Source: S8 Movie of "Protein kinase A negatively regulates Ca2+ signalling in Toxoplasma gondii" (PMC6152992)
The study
The authors place Toxoplasma tachyzoites, the motile stage of this intracellular parasite, on cultured host cells and film them live. They test what the parasite kinase PKAc1 does, using a conditional knockdown line (PKAc1 cKD) in which adding anhydrotetracycline (ATc) lowers PKAc1.

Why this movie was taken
It is an untreated control. The parasites are PKAc1 cKD without ATc, so PKAc1 is still made. They carry GCaMP6 (green, brighter when cytosolic calcium rises) and mCherry (red, the reference for a green/red ratio), overlaid on a transmitted-light image; green plus red looks yellow. Single panel. Confocal, typically five z-planes covering 5 µm, about 1.3 s between time points. The printed clock runs from -17.29 s to 582.54 s; its zero is set relative to a tracked parasite. The host cells are fibroblasts (human foreskin or mouse embryonic; which is not stated for this movie). The length of the white scale bar is not stated.

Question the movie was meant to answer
What happens to the cytosolic calcium signal of a tachyzoite over time as it meets a host cell, when PKAc1 is present?

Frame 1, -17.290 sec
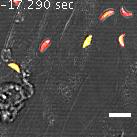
Toxoplasma tachyzoites must enter a host cell to replicate, and cytosolic calcium helps switch them between moving and settling. In known biology, calcium released from internal stores, along with entry from outside, activates kinases such as CDPK1. These drive microneme secretion, which delivers adhesins to the surface, and an actin-myosin motor pulls on the adhesins for gliding and invasion. Once inside, the parasite has to quiet this programme, and PKAc1 is a candidate for doing so. Here PKAc1 is still made, so the movie should show the normal calcium course around host contact.

At this moment the tachyzoites are not synchronised. Two have strong GCaMP6 signal relative to mCherry, one of them beside the granular, blebbed cell, which is probably a rounded or damaged host cell. At least two others are dominated by mCherry, indicating low calcium, and the rest lie between. Such a spread fits individual parasites firing calcium rises on their own schedules, although differences in reporter level or focal depth could add to it. The fibroblasts are spread so thin that only faint fibres and granules mark them. The crescent-shaped parasites seem to lie over or against them, but one frame cannot show who is gliding, attached or already inside.

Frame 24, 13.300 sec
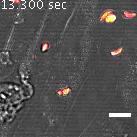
The central tachyzoite appears to switch from gliding to invading, and its calcium falls as it does so. With GCaMP6 high, it glided more than a body length every 5 s, then slowed sharply about 5 s before time zero. It creeps on at less than a fifth of that speed, its body and path swinging round by more than 45°, probably as its apical end engages the host surface. From about 8 s it has a waist, with a mCherry-dominated front lobe and a rear lobe that keeps more GCaMP6. The waist is probably the moving junction, the tight ring of parasite proteins through which the body squeezes into the host cell. GCaMP6 stays high for about 10 s after the slowing, then loses more than half of its excess between about 7 and 12 s, so the drop coincides with the waist rather than with stopping. The parasite creeps too slowly for movement between channel exposures to explain the front-to-rear difference; depth could, or a real calcium gradient.

The high-GCaMP6 tachyzoite near the blebbed cell glided out of view, and another came in, now overlapping a nearly stationary parasite. The low-calcium one left of centre only tilted or pivoted in place, while the intermediate crescent turned and drifted slightly.

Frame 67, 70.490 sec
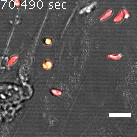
The central tachyzoite has probably completed entry, and its calcium stays low. Its GCaMP6 excess was gone by about 21 s, while it was still creeping forward, and it stopped at about 30 s as the waist disappeared. In other work tachyzoites enter within seconds, and a clear body constriction marks the junction (PMC5101828), so this entry is rather slow but fits the moving-junction reading. The vacuole membrane is not visible, and the parasite still looks as refractile as its free neighbours, so how deeply it lies cannot be judged.

Stopping alone does not switch calcium off. The high-GCaMP6 newcomer left the overlapping pair, slowed, and halted by about 52 s left of centre, yet remains GCaMP6-bright. Its round profile suggests it travelled and now stands on end; fluid flow may have helped carry it, because an unlabelled body sweeps the same way much faster at about 53–60 s. Just above it, the parasite that had tilted upright turns GCaMP6-high between 61 and 70 s without travelling. Calcium and travel are therefore only loosely linked here.

Two other newcomers, one joining the upper group and one beside the granular material at the left, lose GCaMP6 signal after settling. They may be invading, or their calcium pulses may simply be ending; PKAc1 could help lower calcium, but this control alone cannot show that.

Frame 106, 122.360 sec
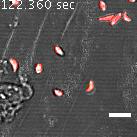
The tachyzoites that have not invaded are firing transient calcium rises, while the probable invader stays mCherry-dominated in place. The parasite beside the granular material at the left regains GCaMP6 signal by about 78 s and fades between about 107 and 112 s. My suggestion that it might be invading now looks unlikely.

Part of the turning here is imposed from outside. An unlabelled body of paired crescents, perhaps non-fluorescent parasites carried by flow, touches the upper upright parasite at about 77 s, and within 3 s that parasite tips over. The body then runs into the left parasite from about 82 s, which is jostled and swings to a new orientation. Both were already GCaMP6-high, so contact did not start their rises. The upper one keeps turning and dims by about 117–121 s; the lower upright one only creeps sideways and keeps just a faint GCaMP6 core at 122 s, so falling calcium does not by itself mark entry.

The crescent on the right moves more than two body lengths, at first with low GCaMP6. A pulse peaks near 105 s and fades while it keeps moving, so calcium above the visible baseline is not needed at every moment of movement. Probably stored calcium is released and then pumped back, with effects on secretion and the motor outlasting the pulse, though flow may add to the travel. Whether PKAc1 shapes that decay cannot be judged here.

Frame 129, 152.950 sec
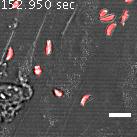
The free tachyzoites keep moving while most show little GCaMP6 signal, so calcium is probably working as brief pulses on top of low-level motility rather than as a simple on/off switch. The right-hand crescent fires a second, weaker rise, strongest at about 133–137 s and largely gone by 148 s. It turns and shifts only about one body length, so this pulse does not restart its earlier, faster travel.

Mostly mCherry-dominated parasites also reorient: the upper one of the former upright pair lies flat and creeps toward the left, the parasite by the granular material swings and shifts away from it, and one of the upper-right pair slides apart from its neighbour. Residual motor activity could do this, as could passive swinging about a loose attachment, and small calcium rises could escape detection here.

The lower upright parasite turns in place and loses its faint GCaMP6-bright core by about 125 s, ending a rise that had lasted about two minutes since it entered the field. The probable invader remains still and mCherry-dominated, consistent with settled quiescence.

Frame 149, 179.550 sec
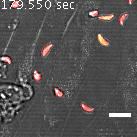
Two low-calcium tachyzoites in the upper-right group fire new calcium rises about 13 s apart, and neither rise has yet launched a fast glide. The lower member of the overlapping pair turns GCaMP6-high between 157 and 162 s and is still high at 179 s, yet stays almost in place. Its mCherry-dominated neighbour tips on end and slides off it. The parasite below crept most of a body length away while mCherry-dominated, and turns GCaMP6-high only between 170 and 175 s, then mainly rotates. In that cell movement came first, so the pulse did not start it.

The staggered onsets suggest each parasite releases its own stored calcium. Without productive adhesion, the motor may turn the body rather than carry it forward, but this is a guess.

The right-hand crescent tips up and swings over without a visible rise, and the parasite by the granular material turns back toward it. The probable invader remains still and mCherry-dominated, the contrast expected if entry ends the pulsing.

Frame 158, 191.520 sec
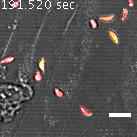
A low-calcium tachyzoite left of centre has fired a calcium rise and then glided, the clearest case in this interval of calcium leading movement. It was mCherry-dominated at 179 s, gained GCaMP6 signal from about 182 s and became strongly GCaMP6-high by 187 s, swinging its long axis round almost on the spot. Only then did it travel about one body length in 4 s, ending against the parasite below it. A lag of a few seconds fits calcium-driven kinases triggering adhesin secretion and motor activity, although neither step is visible.

The response differs between cells. The lower GCaMP6-high parasite in the upper-right group, still brightening until about 182 s, flipped its body and shifted less than a body length by about 187 s, then nearly stopped while still high. The rise in the parasite above it fades slightly without travel.

Mostly mCherry-dominated parasites still swing or pivot, while the probable invader stays quiet and still.

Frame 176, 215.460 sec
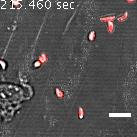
Calcium rises in the free tachyzoites are now ending one by one, but their movement carries on. In the upper-right group, the lower parasite loses most of its GCaMP6 excess between about 190 and 206 s, roughly 30 s above baseline in all, and creeps most of a body length up against its neighbour as it fades. That neighbour, high for some 45 s, falls to baseline by about 211 s in place. Calcium is probably being pumped back into stores or out of the cell; whether PKAc1 aids this is untested here.

The pair left of centre exchanges places within 4 s. The GCaMP6-high member then swings around its low-calcium partner and tips up from about 209 s. Its body looks whitish while tipped, with GCaMP6 tint only in some frames, so whether its rise has ended cannot be read; its motor activity seems to pivot it about a contact rather than carry it away.

Other low-calcium parasites also move: one below the upper-right group creeps nearly a body length, and the right-hand crescent swings and tips. The probable invader remains still and mCherry-dominated, its calm outlasting these pulses.

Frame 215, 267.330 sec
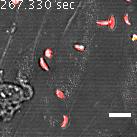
The free tachyzoites are in a low-calcium lull, yet they keep turning and drifting, so visible calcium rises again seem unnecessary for slow movement. The last active cell of the pair left of centre lies down still GCaMP6-high at about 219–227 s, then tips up again and has no clear GCaMP6 excess from about 229 s or when it next lies flat at 242 s. Its rise therefore lasted about 45 s. It swings around its partner and then parts slightly from it.

The parasite below the upper-right group drifts over a body length while reorienting repeatedly, which suggests a loose attachment, perhaps with passive drift, rather than directed gliding. The right-hand crescent shifts about one body length by roughly 240 s, then mainly swings. The parasite by the granular material leaves view at low calcium.

A GCaMP6-high newcomer appears at the right edge between 259 and 267 s, probably gliding in, so the lull is not shared by every parasite. The probable invader stays still and mCherry-dominated, as expected if it has settled inside the host cell.

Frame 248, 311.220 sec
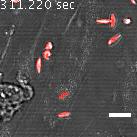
The probable invader is calcium-quiet but not motionless. Between about 279 and 289 s it swings its long axis and loses both its bright centre and the dark rim it had shared with the free parasites, becoming a dim, soft-edged body among rearranged host granules, with no GCaMP6 rise. It may turn and sink flat inside its vacuole, or host cytoplasm may move over it; either way it now looks more embedded in the host cell than before. A late end to entry cannot be excluded, because the vacuole is unlabelled.

The newcomer glides in and loses its GCaMP6 excess largely by 277 s and fully by 282 s. It then creeps and turns for most of a body length beside the upper-right pair. Its calcium thus falls around arrival, but nothing indicates entry. The lengthwise member of that pair, the same parasite that fired from about 160 to 210 s, rises again from about 271 s and fades gradually to baseline by about 308–311 s, without travelling. Its partner, which had also fired near 175–205 s, stays low.

The loosely attached drifter covers about two body lengths at low calcium and joins the pair left of centre. Nearby parasites take different paths, so uniform flow cannot explain this; residual motor activity may contribute.

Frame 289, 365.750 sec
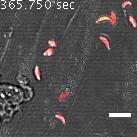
One attached tachyzoite is firing calcium rises repeatedly. The lengthwise member of the upper-right pair turns GCaMP6-high again from about 353 s and is still high at 365 s. Counting its rises from about 160 and 271 s, this is the third, after intervals of roughly 110 and 80 s. Its partner stays low, so the trigger is probably internal, perhaps tied to the time its stores need to refill, though the intervals are unequal. As before, it does not travel. It had already gone from a straight to a crescent profile by 320 s, probably by rolling.

The other parasites reorient without visible rises. The one below the pair turns through a net 90° or so in 55 s, but swings back on the way at about 319–335 s and, by some 50°, at 351–362 s, while shifting only about half a body length. This back-and-forth fits a body rocking about an attachment better than steady motor-driven rotation. In the group left of centre, the lowest tips up, lies down again and creeps half a body length.

The probable invader stays in place, soft-edged and mCherry-dominated, and has not pulsed.

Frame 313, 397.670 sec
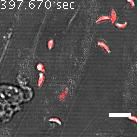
The repeatedly firing tachyzoite, the lengthwise member of the upper-right pair, is ending its third tracked calcium rise. It stays GCaMP6-high to about 383 s, dims by 388 s and is at baseline by 394 s, a rise of roughly 40 s with no travel. Its partner does not join in, so this looks like release and clearance within one cell.

Displacement instead occurs in low-calcium cells. Left of centre, the middle parasite turns and partly stands on end, then jumps nearly a body length between about 390 and 392 s and ends against the lowest one. No rise is visible around the jump. A brief residual motor stroke or a released tether could explain it.

The parasite below the upper-right pair steepens and then swings back, again as if rocking about a loose attachment. The bottom parasite rocks similarly. A low-calcium neighbour tumbles in beside the pair. The probable invader stays in place without pulsing.

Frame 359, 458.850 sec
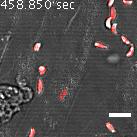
The free tachyzoites remain in a low-calcium lull, with no clear GCaMP6-high cell, yet several still travel. The two bottom parasites each shift roughly one and a half to two body lengths while turning and tipping, and the uppermost of the group left of centre moves about one body length in steps. All three travel leftward, as do two newcomers entering from the right edge. An unlabelled, out-of-focus body also crosses the field leftward in about 15 s, from 431 to 446 s, so fluid is flowing that way. Passive drift by loosely held cells now looks likely, alongside residual motor activity.

Held cells mainly pivot. The parasite below the upper-right pair rocks about a loose attachment and ends nearly flat at 458 s. The repeatedly firing cell swings about its contact with its partner after about 455 s. Its whitish look with a dark rim suggests tilting or lifting, and it shows no GCaMP6 excess yet. No further rise has appeared about 105 s after its last one began, within the range of its earlier intervals of roughly 110 and 80 s, so its stores keep no fixed clock.

The probable invader stays put without pulsing.

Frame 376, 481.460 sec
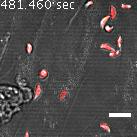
The repeatedly firing tachyzoite has another, somewhat weaker calcium rise: a GCaMP6 excess appears at about 464–466 s, is strongest by about 476 s as the cell swings about its partner, and has largely faded by 481 s. Other parasites that look whitish from tilting show no such excess, so tilt does not explain it. It begins roughly 110 s after the previous rise, following intervals of about 110 and 80 s, so its stores release repeatedly but irregularly.

Leftward fluid flow has direct support again: a second unlabelled, out-of-focus body sweeps across the field within about 15 s. The topmost parasite travels about one and a half body lengths the same way without a clear calcium rise, and the uppermost one left of centre and the lower-right one shift less. Loose adhesion with passive drift fits these best.

The two newcomers move as a linked pair, folding at a shared tip with a small bead between them, perhaps a residual body left from division, until they meet the pivoting parasite beside them. The probable invader stays put and mCherry-dominated, consistent with shelter inside a host cell.

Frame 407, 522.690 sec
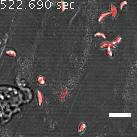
The free tachyzoites return to the low-calcium lull, and what separates them now is how firmly each is held. Three loose ones, the topmost, the uppermost left of centre and the lower-right one, travel roughly one to two body lengths leftward in 41 s while turning, with no clear GCaMP6 rise. Their shared direction and similar speeds favour passive drift.

The repeatedly firing cell keeps its tip against its stationary partner and swings, losing nearly all of its GCaMP6 excess by about 484 s and the last flickers by the mid-490s. This rise lasted only about 20 s, shorter than its earlier ones. Its tumbling neighbour alternates between whitish and mCherry-dominated as it turns, without GCaMP6 excess, then slips about a body length away; its changes therefore report tilt rather than calcium.

The linked pair keeps folding, and by 522 s all three tips in that group meet. Sticky surface adhesins could hold them, so a residual body is not the only explanation.

The probable invader neither drifts nor pulses, as expected of an enclosed cell.

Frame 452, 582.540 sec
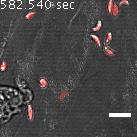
Even as the film ends, the free tachyzoites show no clear GCaMP6 rise, yet several keep moving. The repeatedly firing cell swings further about its tip from about 553 s and by 574 s has folded alongside its partner, with no new rise, so even this large reorientation needs no visible pulse. The topmost parasite drifts over two body lengths, briefly whitish but not GCaMP6-high, which again suggests tilt or lift. The lower-right one leaves view. Left of centre, the lowest moves over a body length and skirts the blebbed cell without entering. Headings differ, so flow alone does not explain every path.

The three-tip contact is weak: one member separates by about 562 s, touches again and parts by 582 s. The other two, probably the linked newcomers, stay joined, favouring a residual body over simple stickiness for that link.

The probable invader stays in place, with no visible pulse since entry. Because free cells also end low, persistent quiet is more informative than low calcium alone. Bleaching of GCaMP6 could add to the late lull, but a rise was still easily seen about 100 s before the end. PKAc1's role needs the ATc comparison.

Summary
Toxoplasma tachyzoites fire calcium rises that, from other work, trigger adhesin secretion and the actin-myosin motor for gliding and invasion. One central parasite, GCaMP6-high at -17 s, glided, slowed about 5 s before time zero and swung its heading. From about 8 s it developed a waist, probably the moving junction. Its GCaMP6 signal relative to mCherry was still high at 5 s, less than half by 12 s and at baseline by about 21 s. It stopped advancing at about 30 s and showed no visible pulse through 582 s, although it turned and became soft-edged within the granular host region (279–289 s).

Parasites that did not visibly enter behaved differently. They fired unsynchronised rises lasting from about 12 s to two minutes, sometimes before travel (182–191 s) and often without it. One attached cell rose at about 160, 271, 353 and 464 s. Otherwise low calcium prevailed after about 230 s, while loosely held cells kept moving, mostly leftward. Unlabelled bodies swept the same way, so fluid drift contributes, and one such body knocked two parasites round at 77–90 s. Calcium therefore acts as pulses that can precede motility, while slow displacement needs no visible rise.

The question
With PKAc1 present, the tachyzoite's calcium is high during its approach and for several seconds after it slows, falls as penetration begins (about 7–21 s), and stays low through and after probable entry. The frames from -17 to 21 s show the fall, and those to 582 s show the persistence.

The movie answers this partly. Only one parasite probably invades, and neither the vacuole nor the junction is labelled; it looks clearly embedded only from about 289 s. Free cells also lose calcium without entering, and late on most are low too, so the fall is not specific to invasion. Depth or bleaching could contribute, although a free cell's rise was still plain at 466–480 s. The movie cannot show that PKAc1 causes the fall; that needs the ATc-treated comparison.

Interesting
1. Calcium rises do not reliably produce travel. One cell rose, then glided (182–191 s), while others stayed high for 40 s or more in place. Productive adhesion may be a second requirement. The observation is fairly sure, the cause a guess. Test: image GCaMP6 with a secretion reporter on surfaces of different adhesiveness.

2. One attached parasite fires four times (about 160, 271, 353 and 464 s), at intervals of roughly 110, 80 and 110 s, while its touching partner fires only once (about 175 s). This suggests triggering within each cell, perhaps limited by store refilling. I am fairly sure of the four rises, not of a fixed rhythm. Test: record many attached cells for longer, with external calcium removed or store refilling blocked.

3. The probable invader turns after entry (279–289 s) without a visible rise and loses the refractile rim it had shared with free cells. It may rotate and sink in its vacuole, host cytoplasm may move it, or enclosure may have finished late. Confidence is low, because depth could alter its outline. Test: label the vacuole membrane and host actin, image in three dimensions, and inhibit parasite or host motors separately.

